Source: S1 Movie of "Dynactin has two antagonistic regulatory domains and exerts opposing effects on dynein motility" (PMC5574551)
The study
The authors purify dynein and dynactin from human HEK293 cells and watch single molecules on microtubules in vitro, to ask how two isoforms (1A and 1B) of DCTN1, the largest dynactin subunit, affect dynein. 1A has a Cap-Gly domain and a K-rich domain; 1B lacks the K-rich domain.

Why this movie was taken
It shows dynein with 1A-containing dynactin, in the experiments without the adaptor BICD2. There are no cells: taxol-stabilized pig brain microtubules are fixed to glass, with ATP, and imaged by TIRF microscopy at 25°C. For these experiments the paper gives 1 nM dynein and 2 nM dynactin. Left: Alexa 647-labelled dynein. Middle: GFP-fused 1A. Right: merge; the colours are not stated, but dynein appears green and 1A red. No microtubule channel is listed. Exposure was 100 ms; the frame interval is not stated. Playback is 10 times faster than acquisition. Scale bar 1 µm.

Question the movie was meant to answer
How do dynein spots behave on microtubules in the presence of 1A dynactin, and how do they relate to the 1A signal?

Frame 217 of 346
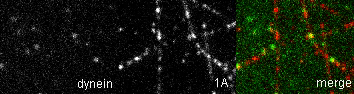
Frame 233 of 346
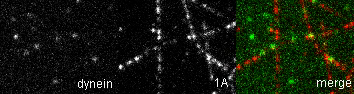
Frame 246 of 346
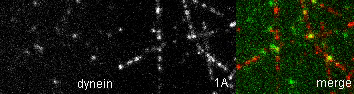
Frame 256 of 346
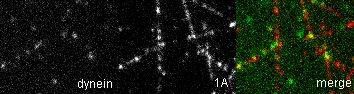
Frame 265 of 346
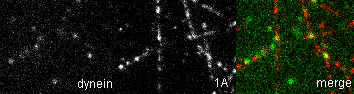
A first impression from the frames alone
The faster mover arrives as dynein and 1A together and starts moving almost at once. Frames: a second dynein signal and a 1A signal build up at the same place beside the resident dynein, then move off together along the upright filament, while the resident stays. In contrast, dyneins docking on 1A already bound at the oblique row's tip slide off or vanish and leave that 1A behind. Inference: mobile complexes may form in solution, whereas dynein meeting lattice-bound dynactin stays inactive. This rests on one event, on a lattice where 1A fluctuates anyway.

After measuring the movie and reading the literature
One motor and its partner land together
In one event of this movie a dynein motor and its helper dynactin appear on a microtubule at the same moment and, after a short pause, travel off together; whether arriving together is what makes a motor run cannot be decided from the few and crowded landings available.

Does dynein pick up dynactin before or after it reaches the microtubule? One event in this movie bears on it, and that event is real. At frame 237-238 a new dynein and a new 1A signal appear together beside a resident dynein, and they travel along the vertical filament to the end of the movie while the resident stays. Fitted onsets agree within about 1-1.5 frames. The 1A step exceeds 99.8% of random filament controls and 1A is present in the frame moving with the dynein.

What the event cannot show comes first. It is one clear joint landing among 19 scored track starts, about 13 of them independent. It cannot show that joint arrival makes a motor run. Three landings ran: one with the clear step; a right-hand runner with no step; and a slow runner whose step is 73rd or 94th percentile depending on whether landing is set at frame 249 or 247. Joint steps do not predict running (p 0.53, or 0.42 without likely re-detections), but half-size steps would be missed in about a third to two thirds of cases, so neither the rule nor its opposite is established.

Details of the first reading change. The gradual build-up is a four-frame running average present in both channels. 'Almost at once' is a pause of about ten frames. The contrast with the oblique row is fair as description: four of four brief visitors did not run, and three of four left 1A unchanged, while one coincided with a drop in 1A. But the bright 1A spots there are themselves immobile, so they are a poor stand-in for ordinary lattice dynactin.

The most likely mechanism for the one event is a complex formed before landing. It is inferred, not seen. Several measurements weigh against it: 1A brightens first two to three pixels below the landing site (one pixel is channel offset), the crossing microtubule's 1A dims by about one standard deviation, and a 1A excursion occurred near the site at frames 58-60. In favour, the 1A below does not dim, and 1A diffusion in the paper is slow for such a jump.

The paper uses this movie to report unidirectional dynein with 1A. Fig 2 plots dynein alone, and arrival order is not scored. Its 2.3 nM affinity (1B; Fig 3) makes joint landing expected, about 41% of dynein by my calculation. Binding in solution and assembly before motility are already known. What is left is one clear example. Many two-colour landings at lower 1A density and without averaging would decide it.

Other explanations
1) Dynein landed and captured a 1A already on this or the crossing microtubule, within the averaging window: about 22%. For: 1A dense here; first brightening at y 53; right oblique arm down about 1 sd. Against: neighbour below not depleted; at the paper's D of about 5 x 10^3 nm2/s 1A diffuses about 60 nm in 0.4 s, under 1 px (my calculation, valid only if frames are 100 ms apart).
2) Chance coincidence with a 1A fluctuation: about 5%. For: an excursion at frames 58-60. Against: 3 of 216 frames, and the 1A then co-travels.
3) Bleed-through or merge artefact: under 3%. Against: the resident dynein is bright without a matching 1A step; separate panels show both colours.
4) Multi-motor particle: can coexist with any of these. For: fast runner is brighter than the slow one in dynein (82 versus 50 peak). Not tested.
5) Sequential landing can also lead to running: not shown and not excluded. For: right-hand runner lacks a full-size step, slow runner landed where 1A was already about 70 grey levels. Against: half-size joint steps would often be missed.

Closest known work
Nearest: PMC5574551 (opened), the source: dynein co-observed with 1A, adaptor-free unidirectional runs, nM affinity in solution. Left as new: the arrival order of one run.
PMC10511499 (opened in passages): intermediate chain-p150 contact in assembly of dynein-dynactin-adaptor; pre-assembled complexes resist competitors. Same: assembly before motility. Differs: adaptor present, arrival order not seen in the passages read.
PMC3618186 (opened in passages): bivalent high-affinity intermediate chain-p150 binding in solution, protein fragments, no landings.
PMC5686545 (opened in passages): human dynein, dynactin and BicD2, classes of motility; adaptor present; in the triple-colour assay described, dynein, BicD2 and microtubules are the labelled parts.
PMC10896695 (abstract only): dynein and dynactin delivered separately in axons.
No paper scoring joint versus sequential landing without adaptor appeared in the searches, which cover only PubMed Central titles and abstracts.

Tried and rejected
Gradual build-up: rejected, a 4-frame running average. Apparent lag of 1A: mostly a 1 px channel offset. Supply from 1A below on the same filament: no depletion; oblique arm ambiguous. No repeated frames.
Joint step as predictor of running: 4 of 19 track starts exceed the 95th percentile (about 1 expected by chance); 1 of 4 ran, against 2 of 15 others, p 0.53. Without the likely re-detections, 1 of 2 against 2 of 11, p 0.42. This shows no association but has too little power to exclude one. On their own sites' nulls two of the weak candidates are at 96.6 and 97.6, and one is only 92.9.
My earlier statement that the slow runner had no joint step is withdrawn: the result changes with a 2-frame, 1 px choice of landing. Speeds in nm/s are not given because the frame interval is unstated.

